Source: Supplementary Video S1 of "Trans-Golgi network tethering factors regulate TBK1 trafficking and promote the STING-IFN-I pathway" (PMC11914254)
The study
The authors ask how TBK1, a soluble kinase that acts with STING in the response to cytosolic DNA, is distributed and transported inside cells. They use cultured cells and mice, with imaging, cell fractionation and biochemistry.

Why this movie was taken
It is part of a survey of TBK1 on vesicles, in which EGFP-TBK1 was co-expressed with markers of different endosomal compartments. Here live COS7 cells overexpress EGFP-TBK1 (green, the kinase) and RFP-FYVE (red, marks early endosomes; the methods call this marker mCherry-FYVE). Cells were imaged about 24 h after transfection on an Olympus SpinSR10 spinning-disk confocal microscope. No STING agonist is mentioned for this movie. It is a single merged two-colour panel, a close-up view. Frame interval, total duration and scale are not given, and no clock or scale bar is visible in the first and last frames.

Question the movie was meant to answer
Where is the TBK1 signal relative to FYVE-labelled early endosomes, and how do the two signals behave over time?

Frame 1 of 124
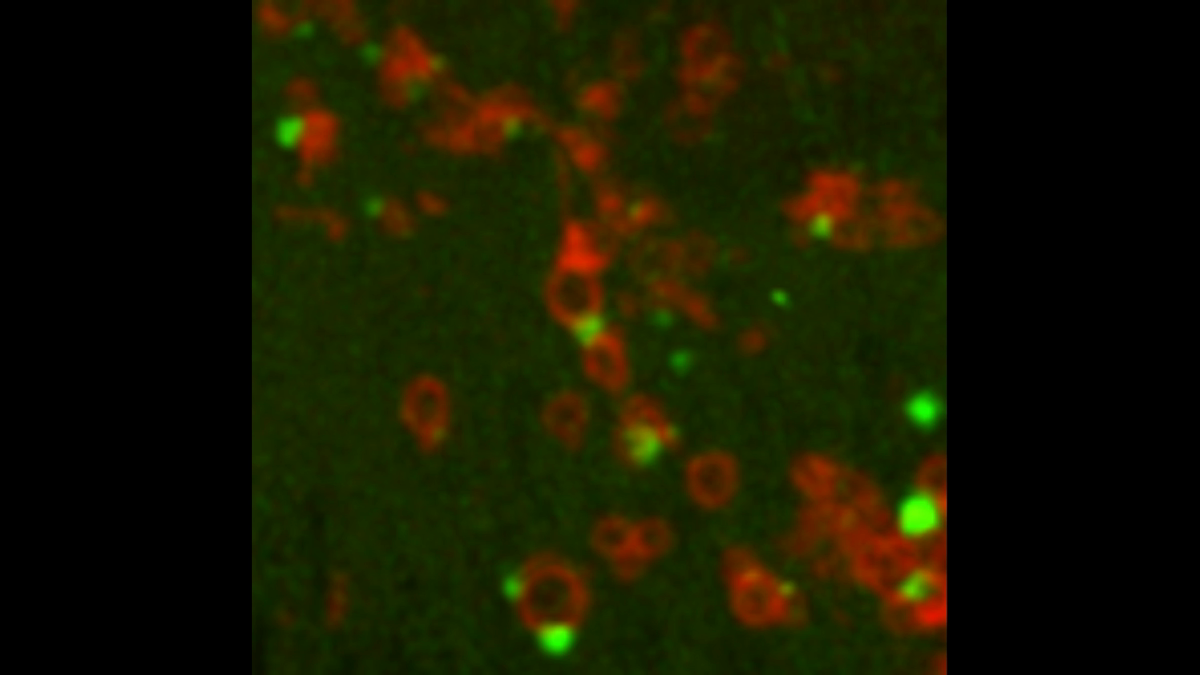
In these COS7 cells, early endosomes sort internalised cargo, moving along microtubules as they fuse and send out tubules. Their membranes carry the lipid PI3P, made largely by the kinase Vps34, and the FYVE domain binds it from the cytosolic side, so RFP-FYVE outlines the endosome surface. TBK1 has no membrane-spanning segment. It is known to be recruited by adaptors and by STING, where it phosphorylates IRF3 to switch on interferon genes. The movie asks whether concentrated TBK1 sits on these endosomes, and whether the two travel together.

At the start, EGFP-TBK1 is split between a faint diffuse cytosolic pool and compact puncta of very different brightness. Many puncta abut FYVE membranes without spreading around them: the large ring-shaped endosome in the lower part of the field carries two on its outer edge, and another lies where two endosomes meet. Other puncta stand apart from any FYVE membrane, and many endosomes carry none. TBK1 therefore seems to occupy separate structures that contact endosomes, rather than coating them. These could be vesicles or protein condensates, and overexpression may promote clustering as well as endosome enlargement. Some signals overlap, but one frame cannot separate attachment from chance proximity in crowded clusters; shared movement would argue for attachment.

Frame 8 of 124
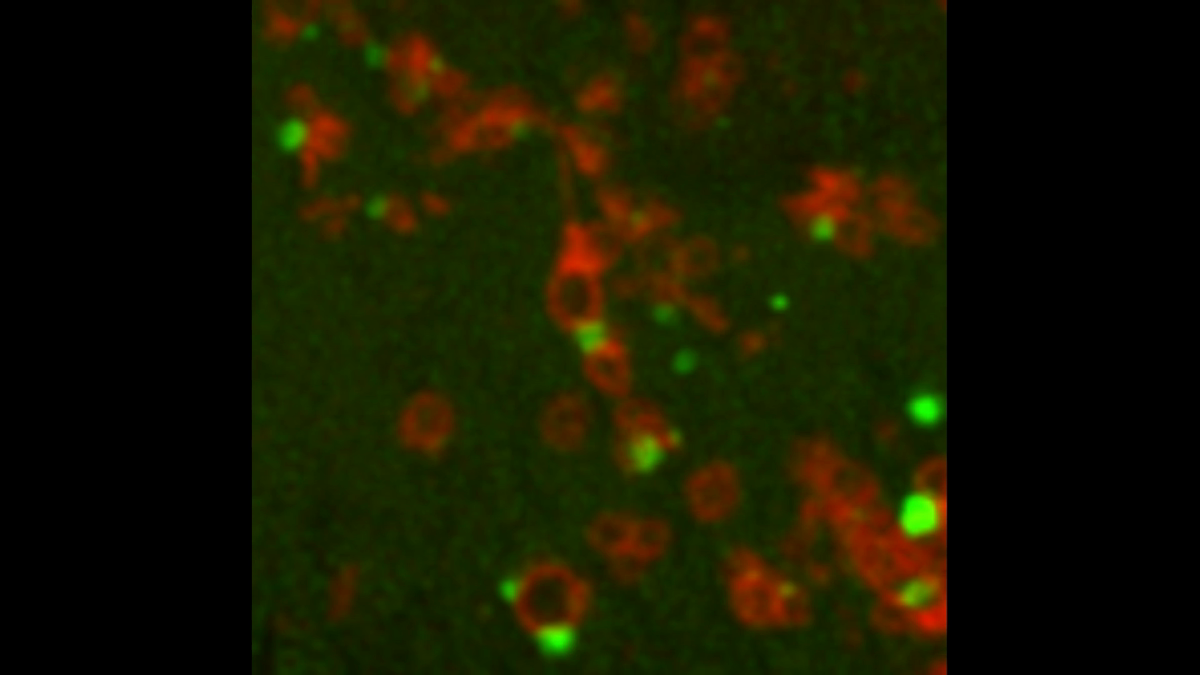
The central chain of early endosomes shifts along its length and takes its TBK1 puncta with it. Its lower endosomes, the punctum at the junction and the one on the lowest endosome all move the same way, by about a seventh of the large endosome's diameter, while the free TBK1 puncta beside the chain move about half as far or in the opposite direction. The large endosome and both puncta on its rim hardly move, so stage drift is not the cause. This is a first hint of tethering, but a weak one: the isolated endosome on the left and the endosome beside the chain's lower end move even farther the same way without a bright punctum, so local cytoplasmic flow may contribute. An endosome travelling some distance with its punctum, against its neighbours, would be a stronger test.

The endosomes also reshape. The isolated one relaxes from an elongated ring to a nearly round one, a thin tubular FYVE structure near the upper left becomes more compact, and the crowded cluster at the lower right rearranges. Motor pulling and changing membrane tension probably drive this, although a small change in focal plane could alter some outlines. TBK1 has not spread along any FYVE membrane. Everything appears in one step at the end of the interval, after repeated identical images, so no speed can be read from it.

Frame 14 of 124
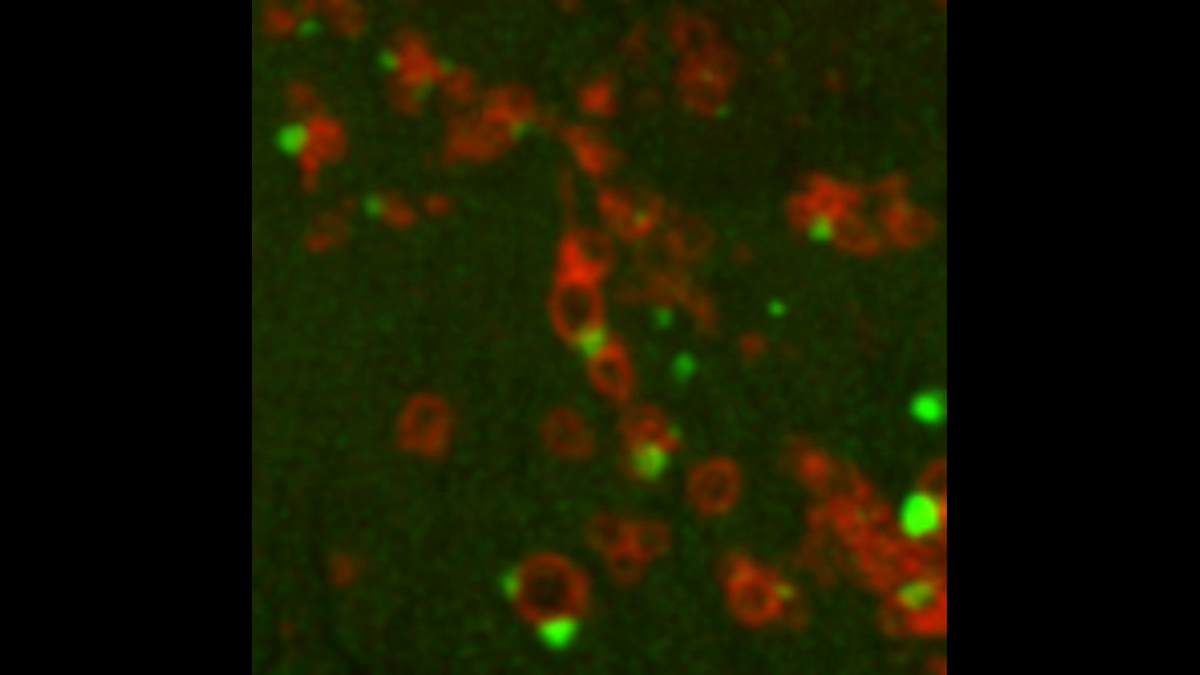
The large early endosome now moves with its TBK1 puncta. It shifts by about a seventh of its diameter toward the upper part of the field, the brighter punctum by almost as much and the smaller side punctum by rather less, and both stay on the rim. In the central chain the upper endosome shifts the opposite way, down against the junctional TBK1 punctum, which moves about half as far, while the endosome below barely moves. The junction is therefore compressed around TBK1 without losing it. Uniform drift of the cell or stage cannot explain both movements, so this modestly strengthens the case for tethering. Free TBK1 puncta beside the chain move a little in the same direction as the junctional one, however, so local cytoplasmic flow could account for that part.

One TBK1 punctum near the upper left, previously separated from its neighbouring FYVE cluster by a small gap, now abuts it. This could be docking or a chance encounter; persistence will tell. Meanwhile FYVE membranes keep remodelling: the elongated one at lower left becomes compact, and an arm of the central network fades, perhaps by retracting or leaving focus. TBK1 still does not spread along endosomal rims.

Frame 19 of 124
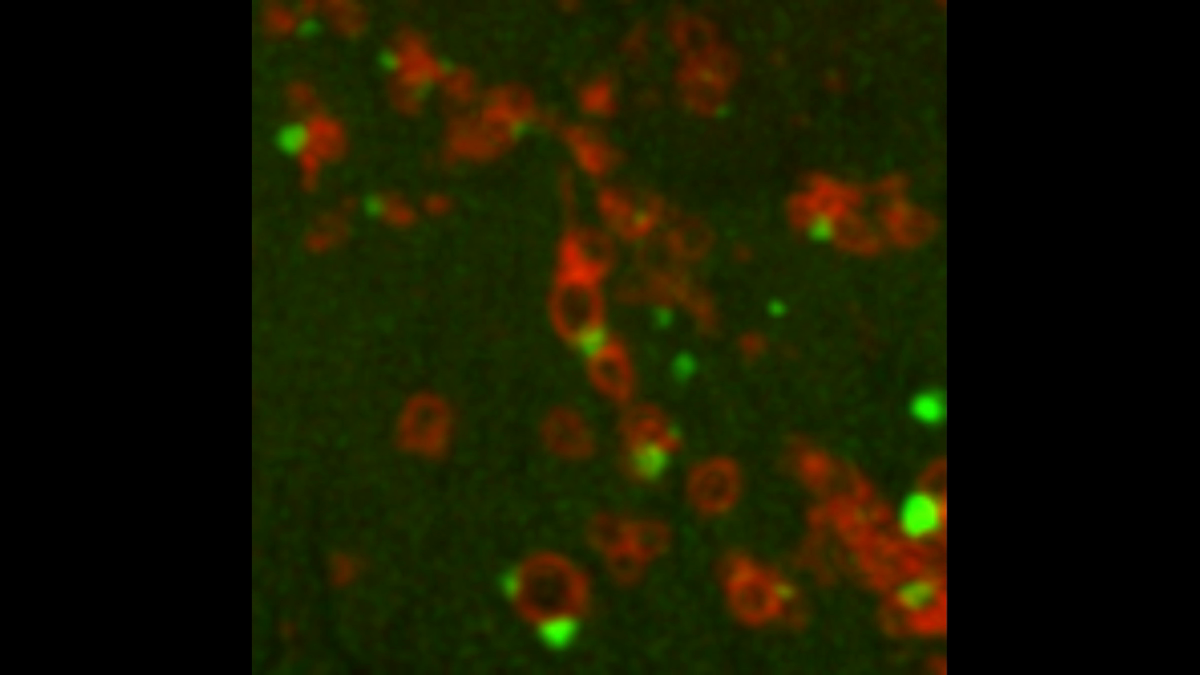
The TBK1 puncta and early endosomes show no change over this interval: every FYVE outline, every TBK1 punctum and even the grain of the diffuse cytosolic TBK1 signal match the previous frame. In a living cell, freely diffusing protein and small vesicles would alter at least slightly between separate exposures, so this is almost certainly one recorded time point shown repeatedly, not a pause in endosome movement.

The continued contact of TBK1 with the large endosome's rim, and at the junction in the central chain, therefore adds nothing to the case for tethering. Nor does it show whether the TBK1 punctum that came up against the upper-left FYVE cluster has docked. Those questions have to wait for the next real time point, when the endosomes have had a chance to move and either carry their TBK1 puncta along or leave them behind.

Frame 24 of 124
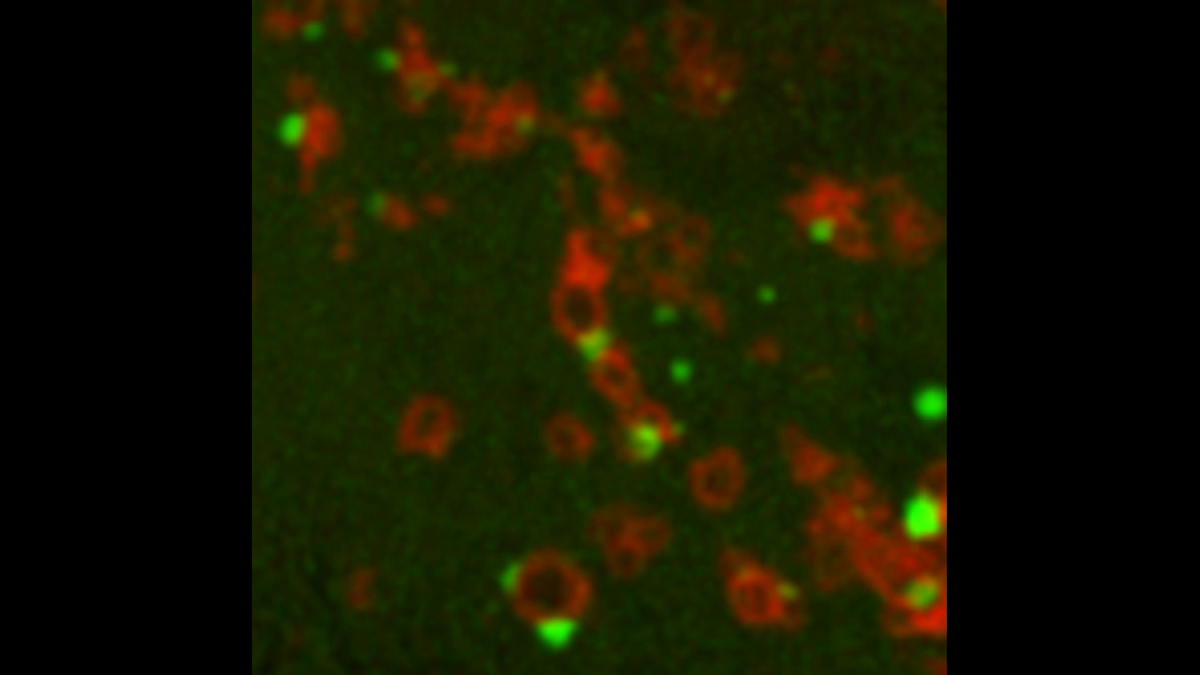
The lowest endosome of the central chain draws up against the one above it, and its TBK1 punctum moves with it. The gap between these two FYVE-labelled membranes closes while the punctum shifts in the same direction and stays on the endosome. The nearest free TBK1 punctum barely moves, and slightly the opposite way, so local cytoplasmic flow, which I raised earlier, explains this shift less well. At the far left, a FYVE cluster and the bright TBK1 punctum against it also shift together. Both cases favour tethering, although the displacements are short and occur in a single recorded step.

Motors or membrane tethers probably brought the chain's endosomes together; in other cells, Rab5 and EEA1 tether early endosomes before fusion, but no fusion is visible here. The small isolated TBK1 punctum to the right of the chain moves without any FYVE membrane and dims, probably by leaving focus, so TBK1 structures can also move independently of these endosomes.

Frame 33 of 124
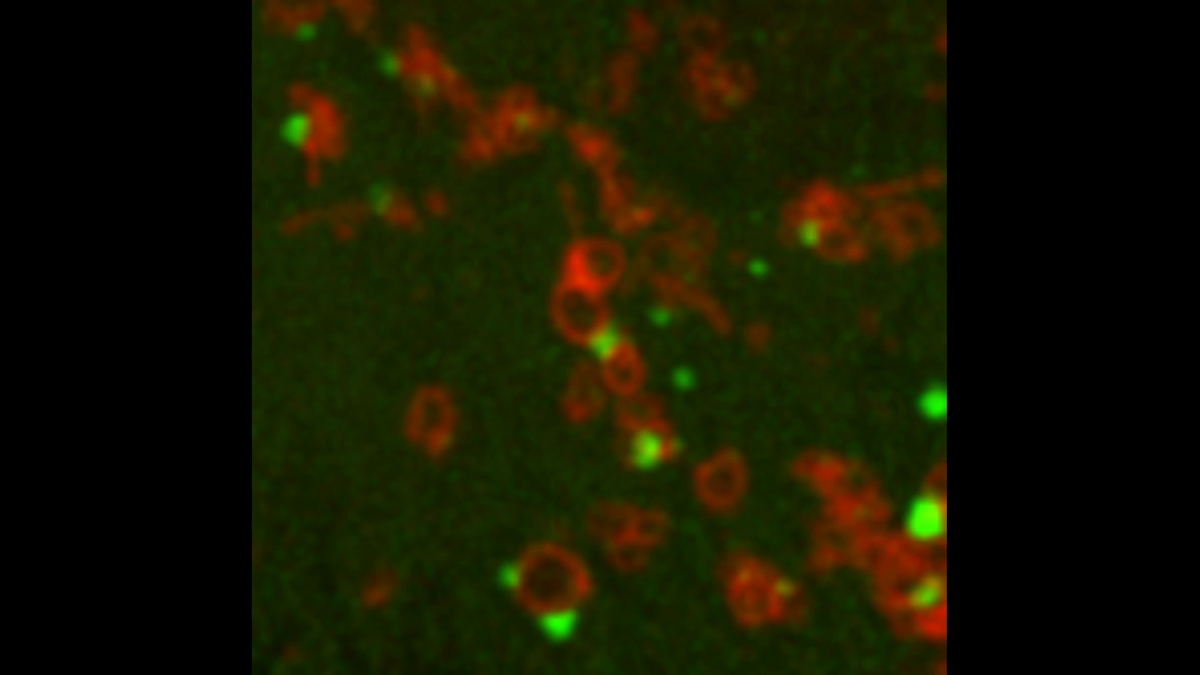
The early endosomes enter a more active phase, extending tubules and changing neighbours, and TBK1 does not enter the tubules. Thin FYVE-labelled processes appear at the far left and beside the right-hand cluster in the first recorded step and persist through the second, when another lengthens near the central chain. In other cells, microtubule motors pull out such tubules and sorting nexins shape them for cargo recycling; that probably applies here. The TBK1 punctum at the base of the left tubule stays there.

In the first step the large endosome moves by about a sixth of its diameter toward the upper part of the field and keeps both puncta on its rim; the isolated endosome shifts almost as far the same way, so local drift may contribute. In the second, a small endosome carrying no TBK1 moves up beside the chain and elongates, without visible fusion. The junctional TBK1 punctum shifts sideways with the endosome below it, while still touching the one above, which moves only about half as far. Tethering therefore gains further modest support. The isolated free TBK1 punctum travels farther than its neighbours, showing again that TBK1 structures can move without FYVE membrane.

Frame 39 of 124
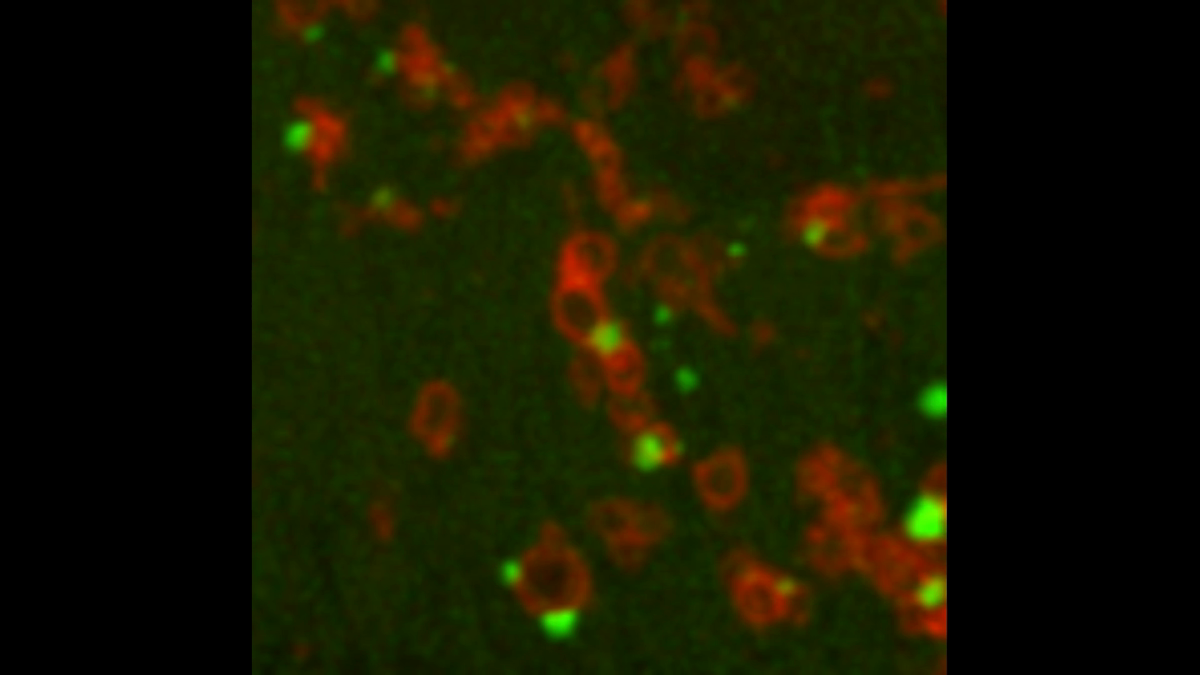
The large early endosome becomes less round and gains a short FYVE-positive projection on the side opposite its brighter TBK1 punctum. A motor may be pulling membrane out there, or a small neighbouring endosome may have docked, since a faint FYVE signal already lay nearby. Both TBK1 puncta hold their places on the rim as the membrane deforms, and none appears on the projection, consistent with TBK1 being held at discrete sites.

The far-left tubule loses its outer portion by retraction, scission or leaving focus, while the TBK1 punctum near its base remains. The junctional punctum also persists, as the endosome below draws closer to the one above. TBK1 might bridge them, but could simply be caught between them.

The isolated free TBK1 punctum travels again, reaching the edge of the faint FYVE network beside the chain; contact is not yet established. All this occurs in one recorded step.

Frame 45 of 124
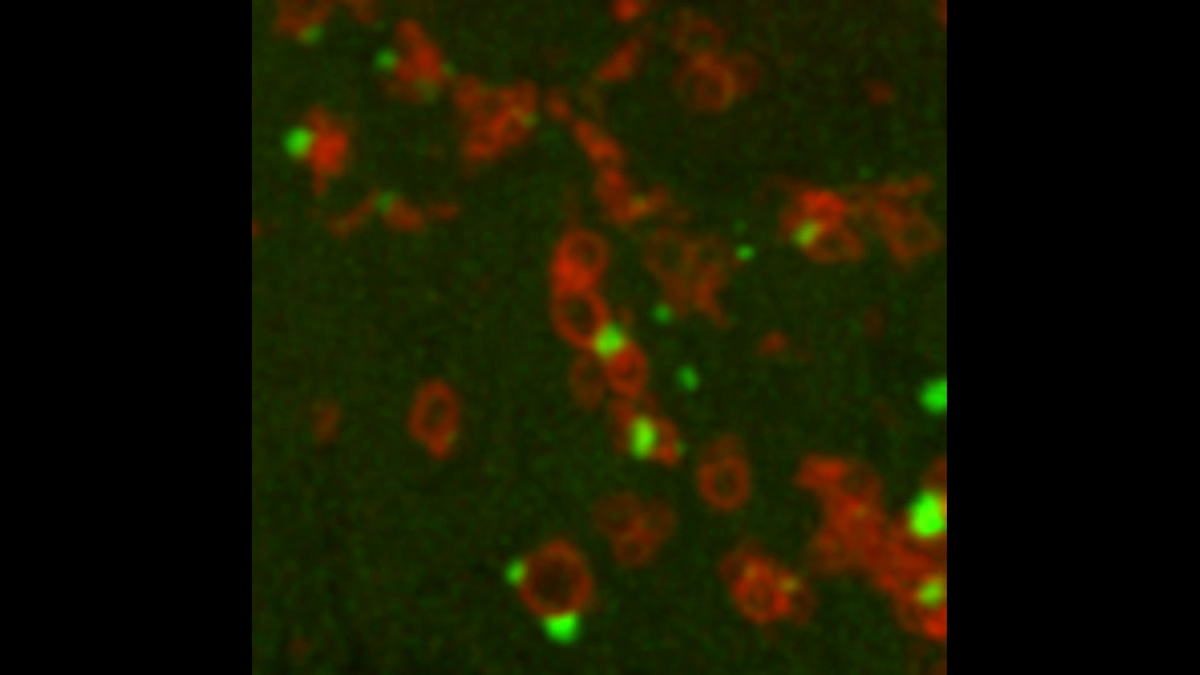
The large early endosome loses its short projection and rounds up again, so the projection was transient: membrane that was pulled out and has relaxed, or a neighbour that let go or left focus. Its two TBK1 puncta shift slightly with the rim and keep their places, consistent with stable attachment. The junctional punctum also stays between its two endosomes.

At the bottom of the chain, the TBK1 punctum elongates and shifts toward the endosome above, while some FYVE membrane of the lowest endosome stays behind. The endosome may have rotated, or TBK1 may be sliding or being pulled across its surface, so attachment need not mean a fixed position.

The isolated free punctum moves slightly away from the faint FYVE network as that network's lower arm shortens, so its approach did not become docking. A small FYVE structure without TBK1 disappears at lower left and another appears above, but one recorded step cannot show whether they are the same endosome.

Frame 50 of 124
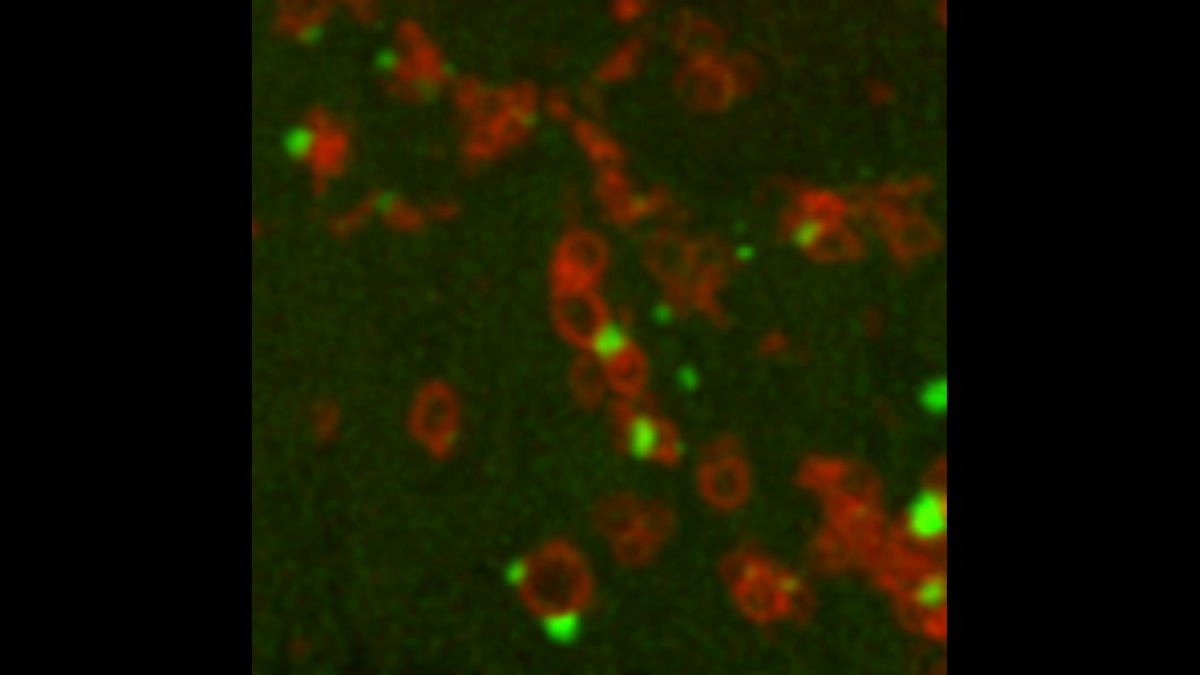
The TBK1 puncta and early endosomes show no change over this interval. Every FYVE outline and TBK1 punctum, and the texture of the diffuse cytosolic TBK1, match the previous image, so this is almost certainly the same recorded time point shown again rather than a pause in endosome traffic.

The contacts on the large endosome's rim and at the junction in the central chain therefore gain no further support as tethers. It also remains open whether the elongated TBK1 punctum at the bottom of the chain is being stretched or dragged over the endosome surface, is two puncta lying too close to resolve, or is passing to the endosome above. The next real time point could help: a return to a compact shape, a split, or a change of partner would each point to a different explanation.

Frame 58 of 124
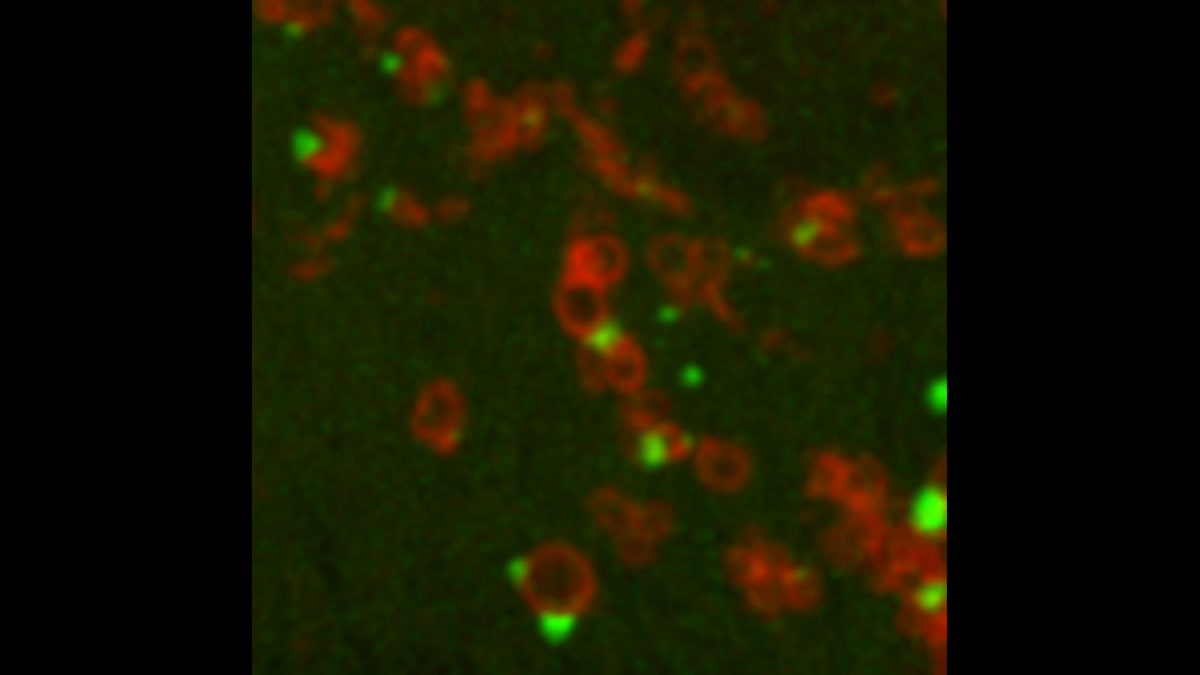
The early endosomes keep remodelling while TBK1 stays at discrete contact sites. At the bottom of the chain, the elongated TBK1 punctum moves with the lowest endosome in the first recorded step, then becomes compact in the second. It neither splits nor passes to the endosome above, which weakens the transfer idea and fits stretching, reorientation or a brief pull. The neighbouring endosome, previously separate and nearly round, draws close and becomes oval, elongated toward the chain, with a small, faint TBK1 punctum now lying between them. This resembles the other junction, but no fusion is visible.

At the far left, FYVE membrane separates from the TBK1-bearing endosome and moves away in both steps without TBK1; scission is likely, though a thin link could be unresolved. Motors probably also straighten the central network into a tubule, where weak TBK1 signal sits partway along, so exclusion from tubules is not absolute. The large endosome keeps both puncta. An isolated free punctum overlaps a faint FYVE signal in the first step, then dims and only partly overlaps it in the second, too little to call docking.

